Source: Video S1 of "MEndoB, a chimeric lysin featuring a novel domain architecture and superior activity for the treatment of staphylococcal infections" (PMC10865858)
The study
The authors select MEndoB, an enzyme that cuts staphylococcal cell walls, from a library and test it in serum, human blood, zebrafish larvae and mice.

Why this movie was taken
It is the vehicle control of the zebrafish experiment. A wild-type (AB/TU) larva, 48 h post-fertilization, was injected into the duct of Cuvier with about 2.5 × 10^4 CFU of Staphylococcus aureus Cowan I carrying a GFP plasmid (pCN56_GFPmut2), then with PBS 2 h later. The larva was anaesthetised, embedded in agarose and kept at 30°C. Green is GFP from the bacteria. Left: GFP over phase contrast; right: GFP alone. Epifluorescence, 4× objective, one image every 15 min. The printed clock runs from 4.50 to 17.25 h (probably hours post-infection; its zero is not stated). Scale bar probably 500 µm, as in the related figure (printed there as 500 mm).

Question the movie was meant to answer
In an infected larva given only vehicle, how do the amount and location of bacterial fluorescence and the appearance of the larva behave over time?

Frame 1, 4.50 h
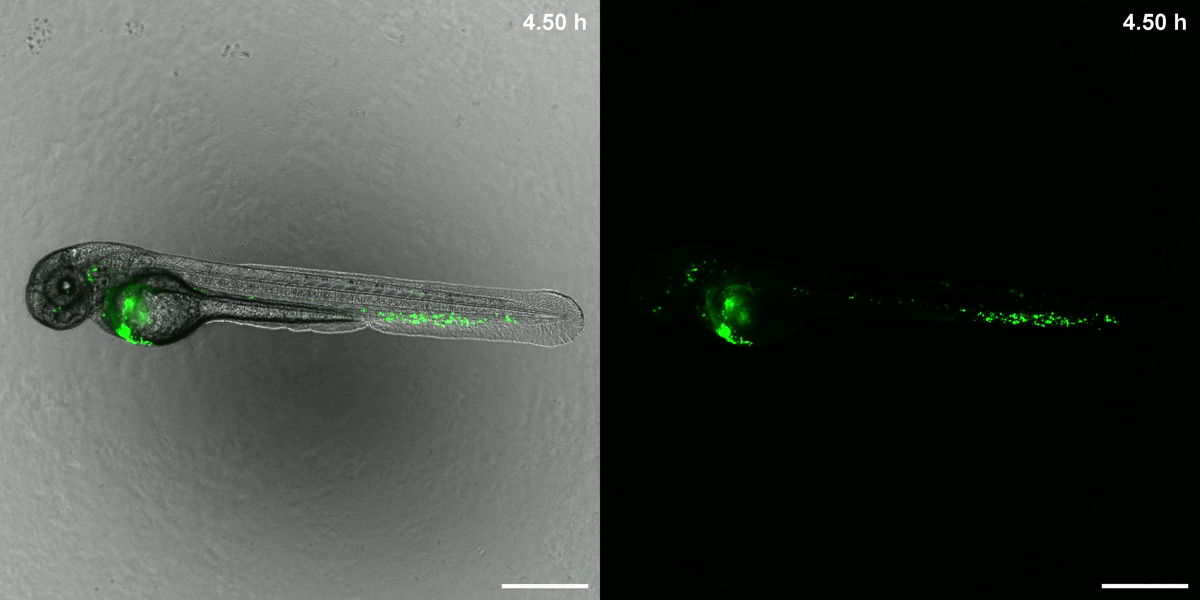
A living zebrafish larva, about two days old at infection, is holding a bloodstream infection whose bacteria have already settled in a few vascular regions. The duct of Cuvier carries venous blood across the yolk to the heart, so S. aureus injected there can reach the whole body within a few heartbeats. At this age defence is innate: macrophages and neutrophils engulf bacteria, and in other zebrafish work macrophages and scavenger endothelium of the caudal vein strip particles from blood. S. aureus can survive inside phagocytes and later escape. With PBS alone, the movie tests whether these host defences contain the bacteria or whether they multiply.

At 4.50 h GFP-carrying bacteria form discrete foci in the ventral tail, beginning just behind the yolk extension, where the caudal vein plexus and blood-forming tissue lie. This clustering suggests capture by phagocytes or vessel lining, although no host cells are labelled. The largest deposit sits over the anterior yolk, near the heart and duct, and may combine trapped bacteria with inoculum left at the injection site. Smaller foci lie behind the eye, with few along the trunk. The larva still looks intact, with a straight body, clear muscle segments, a smooth yolk and a continuous fin fold.

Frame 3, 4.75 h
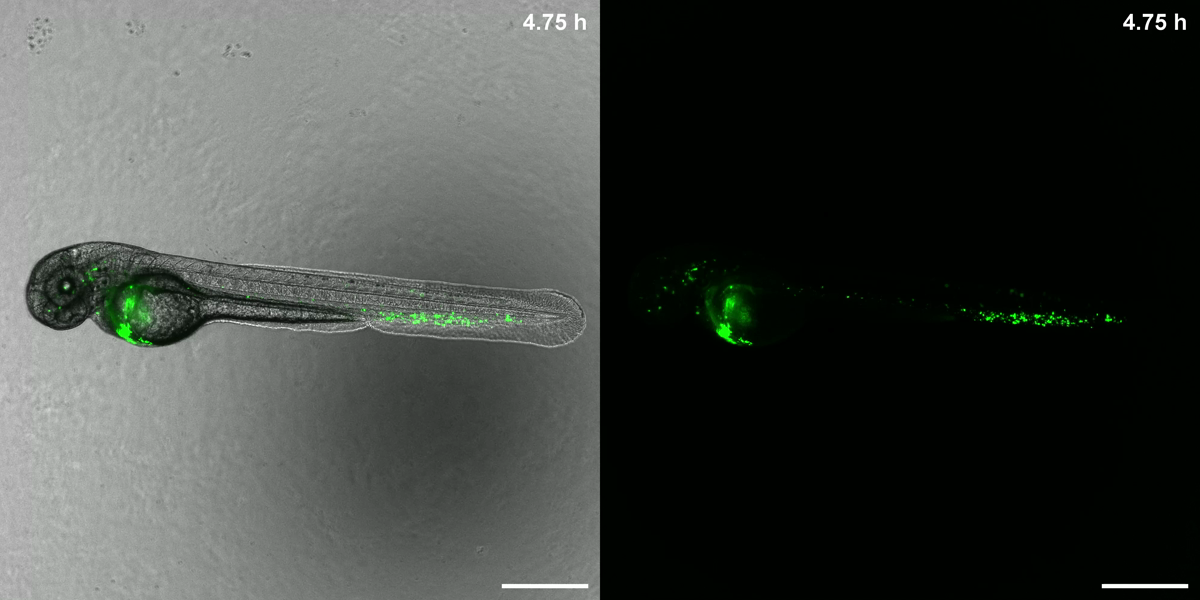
The infection is essentially holding steady over these 15 minutes: bacteria remain in the anterior yolk, the ventral tail and the head, with no clear rise or loss of GFP. S. aureus at 30°C probably needs longer than this to double, so the interval cannot tell containment from slow growth. The persistence of the tail foci supports the earlier view that these bacteria are held in tissue or cells rather than drifting in blood.

The few changes are among the small foci. Those around and behind the eye are rearranged and look somewhat more numerous, and single foci along the trunk vessels have shifted or newly appeared. Bacteria carried inside crawling phagocytes could do this, as could a few cells released into the blood and caught again, but a slight change of focus could reveal them too. The larva's body, yolk and fin fold remain intact, so there is no visible tissue damage yet.

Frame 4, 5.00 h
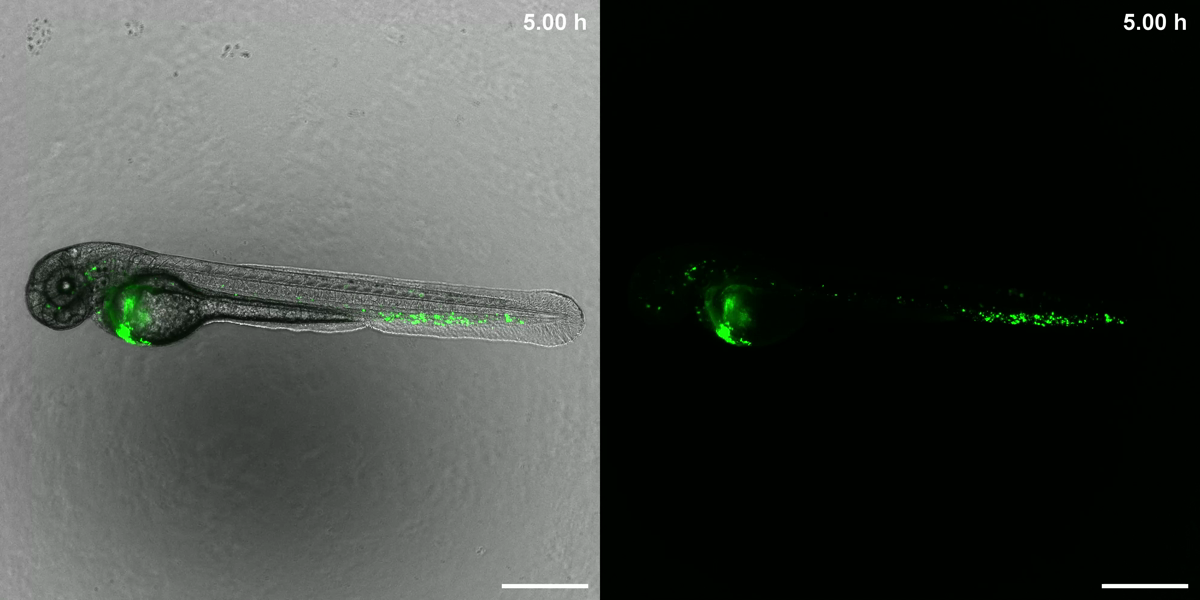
The infection is still in a holding phase: neither the large yolk deposit nor the band of tail foci shows a clear gain or loss of GFP, so any bacterial growth or killing is too small or too balanced to see.

The scattered bacteria are more informative. Along the trunk vessels some foci keep their place while neighbours turn up tens of micrometres away. If these are the same foci, they moved at a few micrometres per minute, a speed known for crawling zebrafish phagocytes and far slower than blood flow. That would fit bacteria carried inside macrophages or neutrophils, but with 15-minute gaps and no host-cell label, release and recapture remains possible.

Behind the eye the foci have shifted again and now look no more numerous than before, so the slight increase I noted at 4.75 h was not sustained and is not evidence of spread. The larva's body, yolk and fin fold remain intact.

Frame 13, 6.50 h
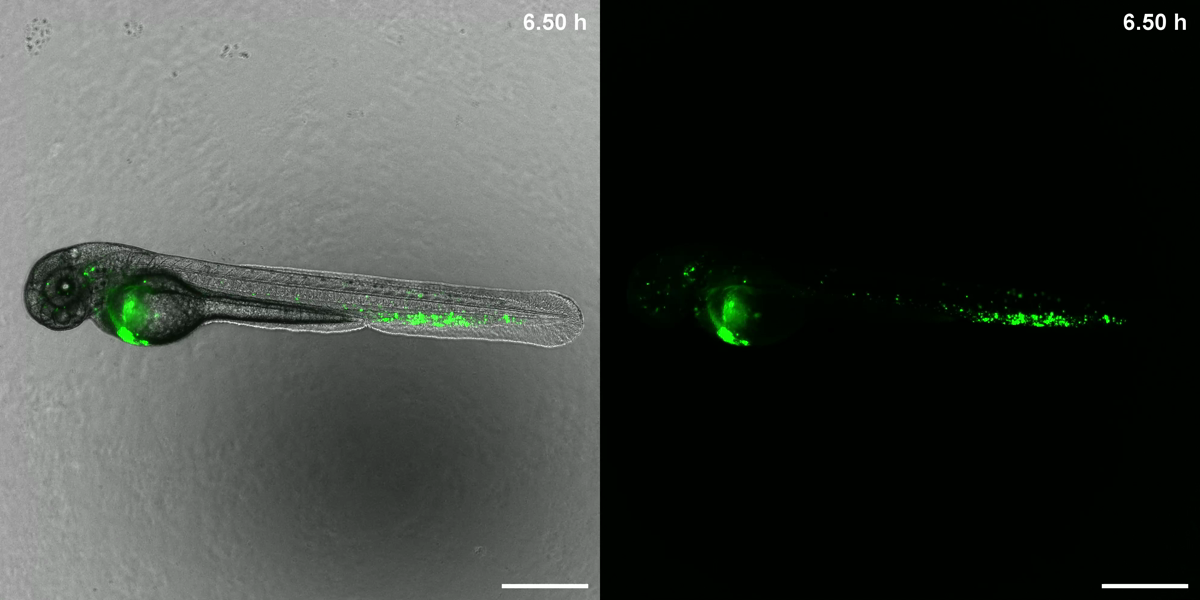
The bacteria in the ventral tail now appear to be gaining on the host: over 90 minutes their GFP rises steadily by about half, and foci that were separate at 5.00 h thicken and partly merge along the caudal vein region. Because the band enlarges mostly where it already lay, local multiplication, inside phagocytes or after escape from them, is the likeliest explanation. More infected phagocytes gathering there, or more GFP per bacterium, could contribute. Total GFP cannot separate these, and it would miss killing that is outpaced by growth.

The yolk deposit also gains, by about a fifth and without moving, mainly as its dorsal lobe becomes denser. Along the trunk, a bright focus probably continues the headward shift seen by 5.00 h: it covers more than 100 µm by 5.50 h and is gone from there by 5.75 h. An infected phagocyte crawling along a vessel could do this, but so could release and recapture. Faint foci become more numerous just ahead of the tail band and dorsal to it, by growth past the detection limit or by seeding. The head foci persist, and the larva's body, yolk and fin fold remain intact, so the bacterial increase precedes any visible damage.

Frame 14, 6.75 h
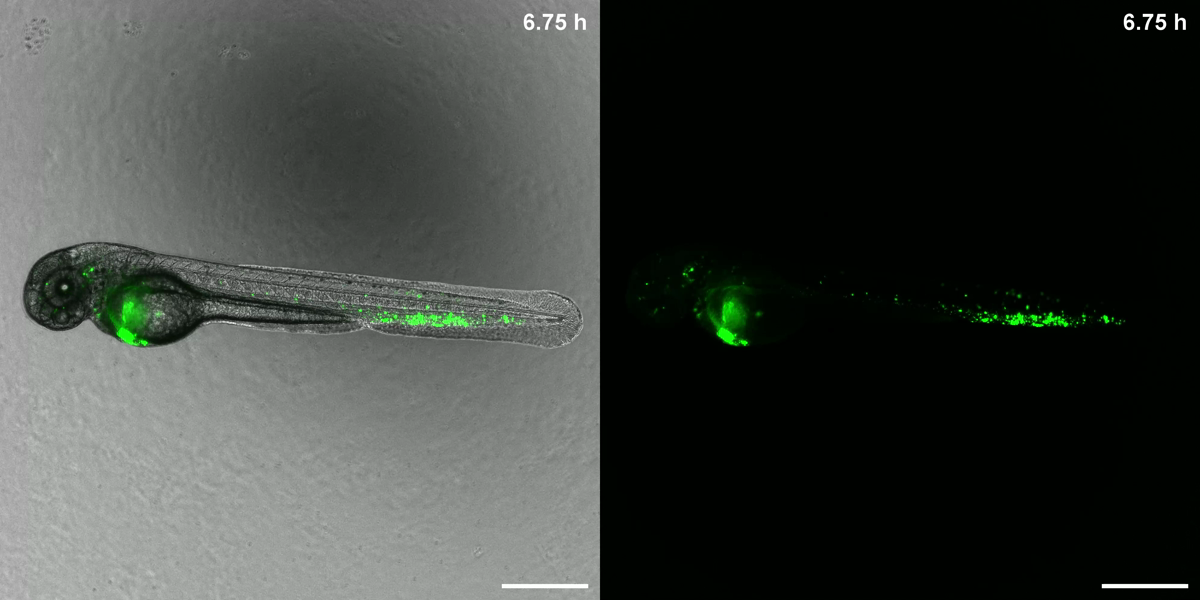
The bacteria in the ventral tail keep gaining while mostly staying where they were caught. GFP of the tail band rises by about a tenth over these 15 minutes, in line with the steady rise since 5.00 h, so growth in place remains the best explanation. The yolk and head deposits change only slightly.

The foci along the trunk vessels, and most of those over the tail muscle, keep their positions, so few are being carried by crawling phagocytes right now. They probably sit in resting phagocytes, in vessel-lining cells or stuck to vessel walls, none of which is labelled. The persistence of the dorsal tail foci also shows that they are lodged there rather than passing through in blood.

One focus just dorsal to the tail band becomes distinctly brighter or arrives there. Bacterial growth, a short move by an infected cell or a change of focus could each explain it. The larva shows no damage; the fainter fin-fold edge follows a shift in illumination.

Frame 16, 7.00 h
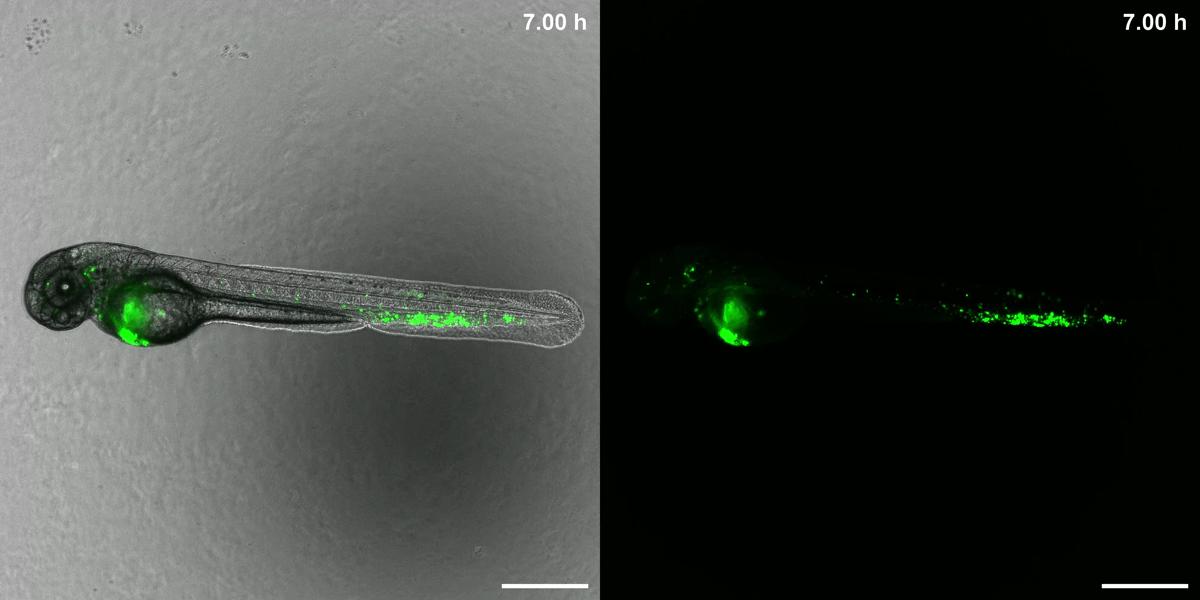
The bacteria in the tail continue to gain gradually: GFP of the band rises by about 5% over these 15 minutes, a small step that extends the rise since 5.00 h. The foci themselves, in the tail band, along the trunk vessels and mostly over the tail muscle, keep their positions. An increase without rearrangement fits bacteria multiplying in resting cells or on vessel walls better than infected cells moving in.

The exception is the focus just dorsal to the tail band that stood out at 6.75 h, which is no longer bright there. Its brightening was therefore probably not bacterial growth, which should have persisted. A passing infected phagocyte, brief lodging of bacteria or a change of focus fits better, and killing within 15 minutes seems less likely.

Around the eye a few foci look slightly clearer, but similar changes reversed earlier, so this is not yet evidence of spread. The larva's yolk and muscle segments look intact, and its fin-fold edge is continuous.

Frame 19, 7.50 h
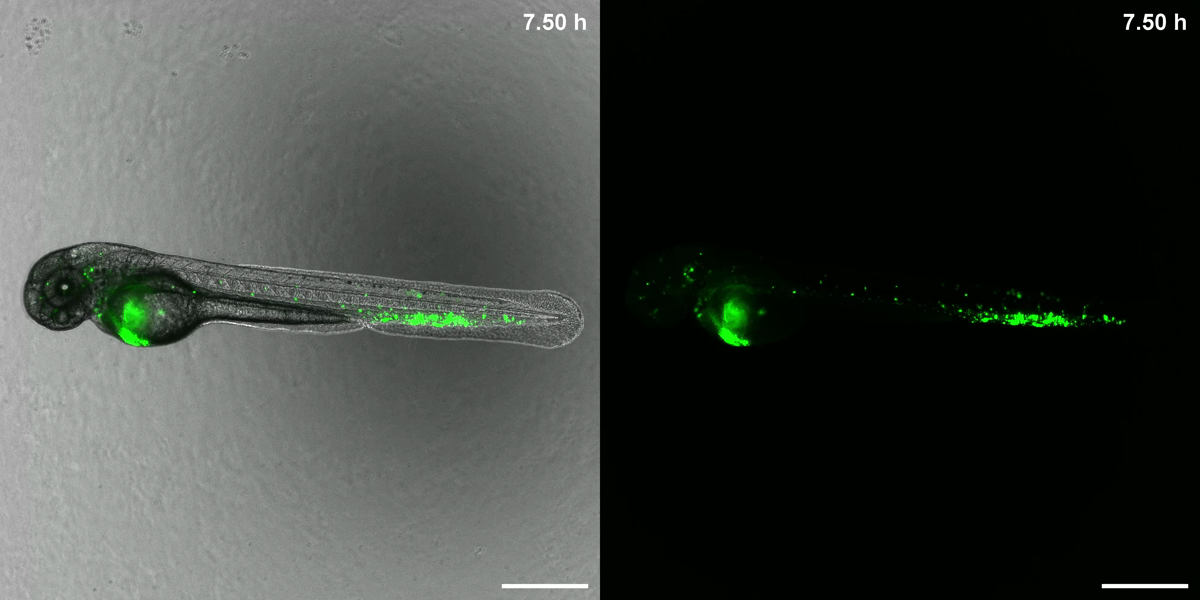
The bacteria in the tail are both increasing and rearranging: over these 30 minutes the band's GFP rises by about 14%, mostly as gaps in its dense middle fill. Near the rear end of the caudal vein region, a compact clump loosens into several separate foci. Slow movement of infected phagocytes would explain this, but bacteria shed from a dying host cell could look the same, and the unlabelled hosts leave that open.

A little ahead of that clump, bacteria become visible as a short dorsoventral streak rising from the band over the muscle, faint at 7.00 h and clear by 7.50 h. Its course suggests bacteria lodged along an intersegmental vessel, although vessels are unlabelled.

Along the trunk, a focus appears just behind the yolk from 7.25 h, perhaps carried or newly caught there, but single foci have come and gone before. The clustered foci over the tail muscle stay put, the yolk deposit becomes somewhat brighter in place, and the larva shows no visible damage.

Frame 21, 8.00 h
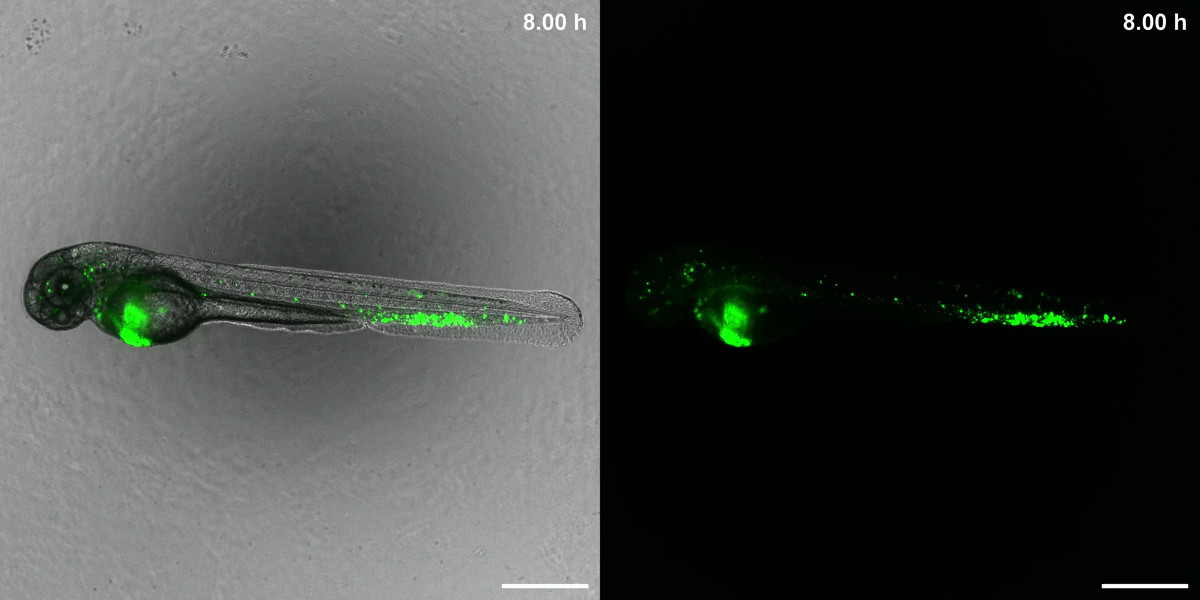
The bacteria over the anterior yolk are increasing more quickly. Their deposit has brightened gradually since about 5.00 h, and over these 30 minutes its GFP rises by a further 15%: the ventral part thickens and both lobes become denser, without a shift in position. The gain is present at both 7.75 and 8.00 h, so a passing change of focus or movement by the nearby heartbeat is unlikely, and local multiplication is the best explanation. Phagocytes cannot enter the yolk itself in zebrafish larvae infected with another bacterium (PMC10194968), but whether these bacteria are in yolk or in the duct above it cannot be told.

The tail band gains about 6%, while the separated rear foci and the cluster over the muscle stay put. The focus just behind the yolk lies about 55 µm farther back by 7.75 h, within reach of a crawling infected phagocyte. Farther back, one focus vanishes as another appears roughly 170 µm nearer the head, which could be faster carriage or release and recapture. Foci around the eye become clearer. The larva shows no clear damage; the fin fold looks different mainly because the illumination shifted.

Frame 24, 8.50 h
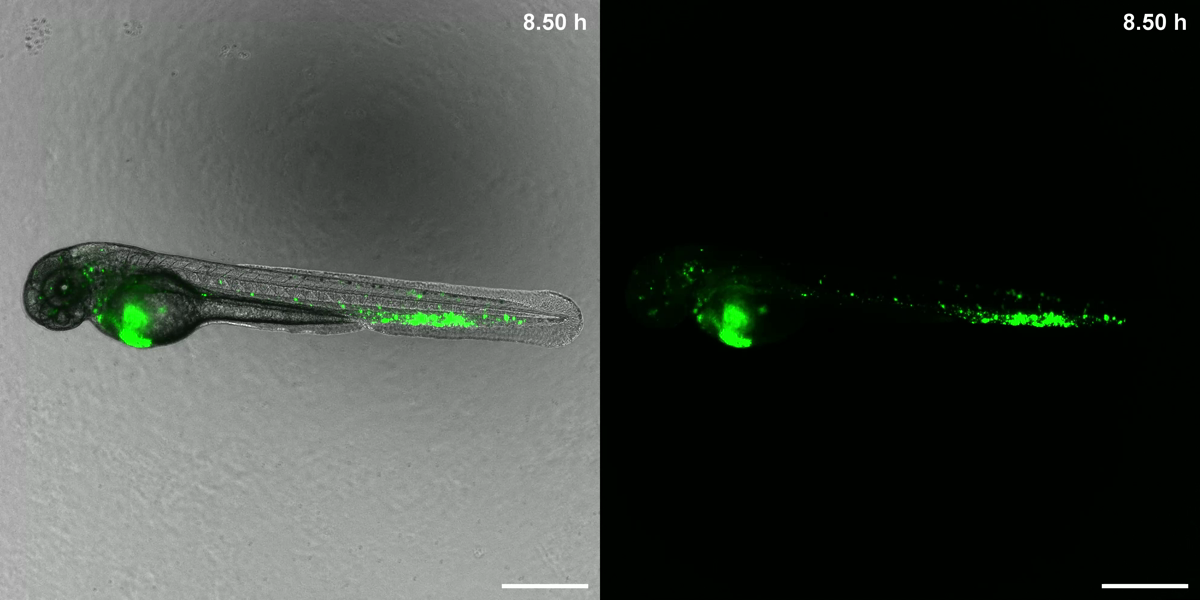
The bacteria over the anterior yolk keep increasing through 8.50 h. Their GFP rises by about another tenth, the saturated core enlarges, and the dorsal lobe broadens until it meets the ventral one. The increase continues at each time point without a shift in position, so local multiplication is the best explanation, and the saturated core hides part of it. Whether these bacteria lie within the yolk or in the duct above it cannot be told from this view.

The tail band gains at a similar relative rate along the same stretch of the caudal vein region. Foci around the eye and just ahead of the yolk, near the heart, also become brighter and somewhat more numerous, so the bacteria are now gaining in the anterior body as well. The main trunk foci, including the one just behind the yolk, hold their positions for 30 minutes, so their carriers are probably resting or the bacteria are stuck to vessel walls. The larva remains straight and without clear damage; its darker head follows the shifting illumination.

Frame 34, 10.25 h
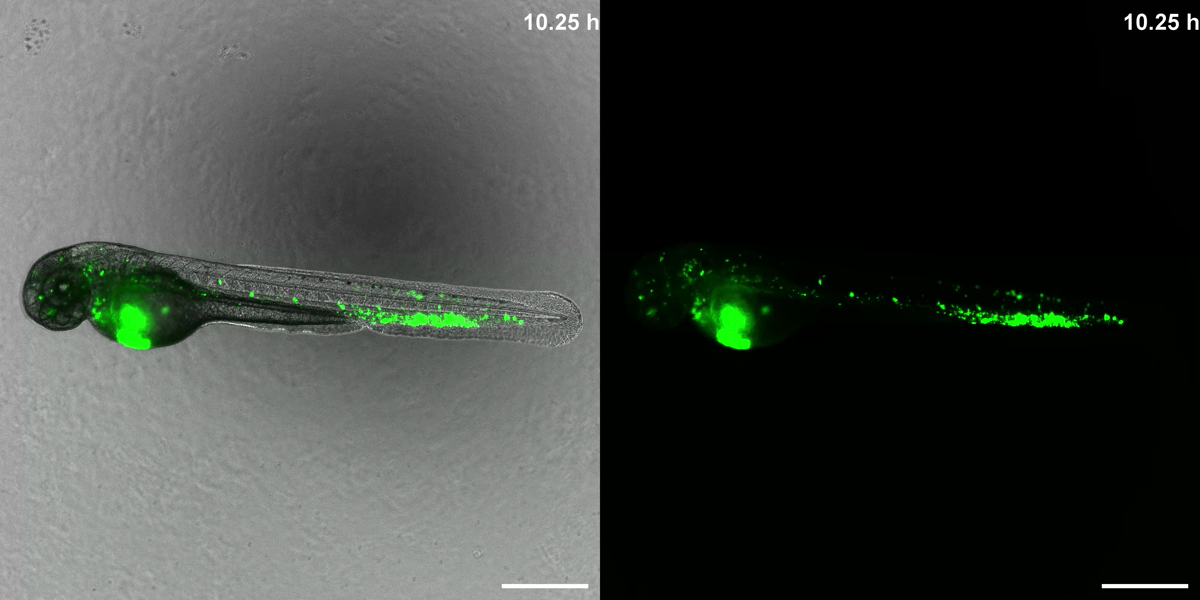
The bacteria are now gaining on the host at every infected site. Over 105 minutes the bright area of the anterior yolk deposit grows by about 70%, its ventral lobe thickens and the two lobes join more broadly, as expected of continued multiplication. The hazier GFP around it may be scattered light or out-of-focus bacteria, so it does not prove spread through the yolk.

Around the eye and between head and yolk, near the heart, foci become brighter and more numerous at each successive time point, and their bright area more than doubles. Growth of trapped bacteria past the detection limit fits this steady rise, though new seeding from blood could add to it.

In the tail, bacteria fill in the front of the caudal vein band. Most trunk foci stay put and brighten; just behind the yolk, one fades as a more dorsal neighbour brightens, through growth there or movement of an infected cell. The larva stays straight with clear muscle segments, but the tail just ahead of the tail fin has become slightly narrower since 7.50 h as the fin-fold edge draws in. A change of focus could contribute, so tissue damage is not established.

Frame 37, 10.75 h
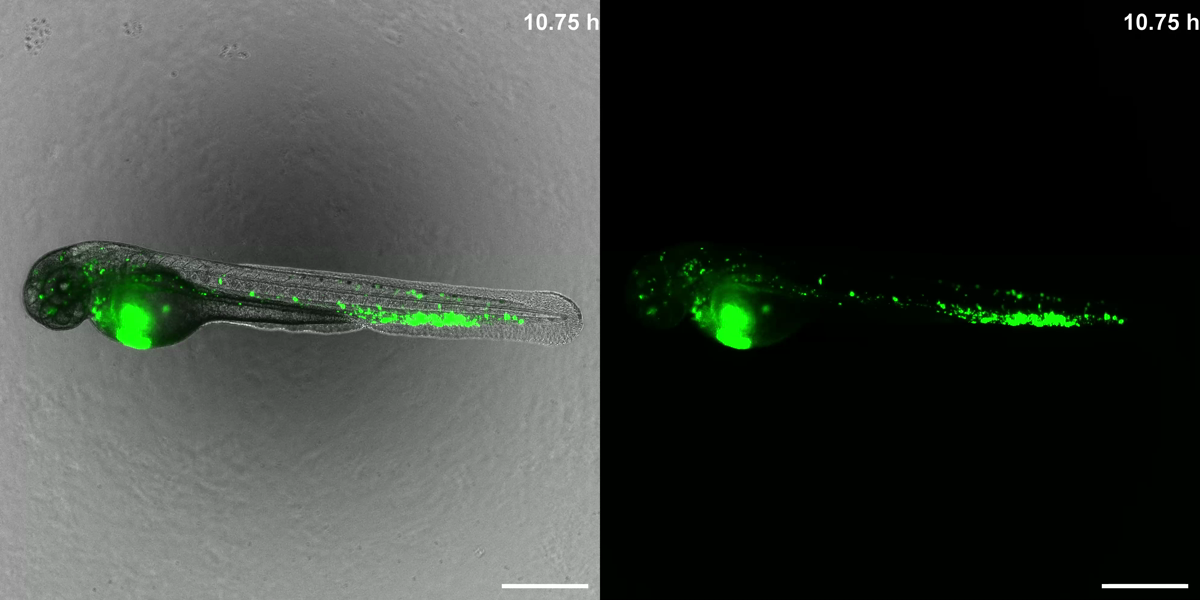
The bacteria increase at all sites over these 30 minutes. Over the anterior yolk the waist between the two lobes fills in further and the dorsal lobe broadens, enlarging the deposit's bright area by about 13% without moving it. GFP is saturated in the core, so growth shows mainly at the edges. The surrounding haze also strengthens a little, but light scattered from a brighter deposit would do the same.

The small, unsaturated foci show the gain best. One isolated focus beside the yolk extension brightens about 1.6-fold without moving, and trunk foci as a group cover about a quarter more area. Such a rise in 30 minutes fits bacterial multiplication in place, although more GFP per bacterium could contribute. Foci around the eye and between head and yolk also enlarge, while the denser tail band gains only about 6% in area. The trunk foci, including the pair just behind the yolk, stay put, so their carriers are probably resting or the bacteria are attached to vessel walls. The larva remains straight, with clear muscle segments and a smooth yolk outline.

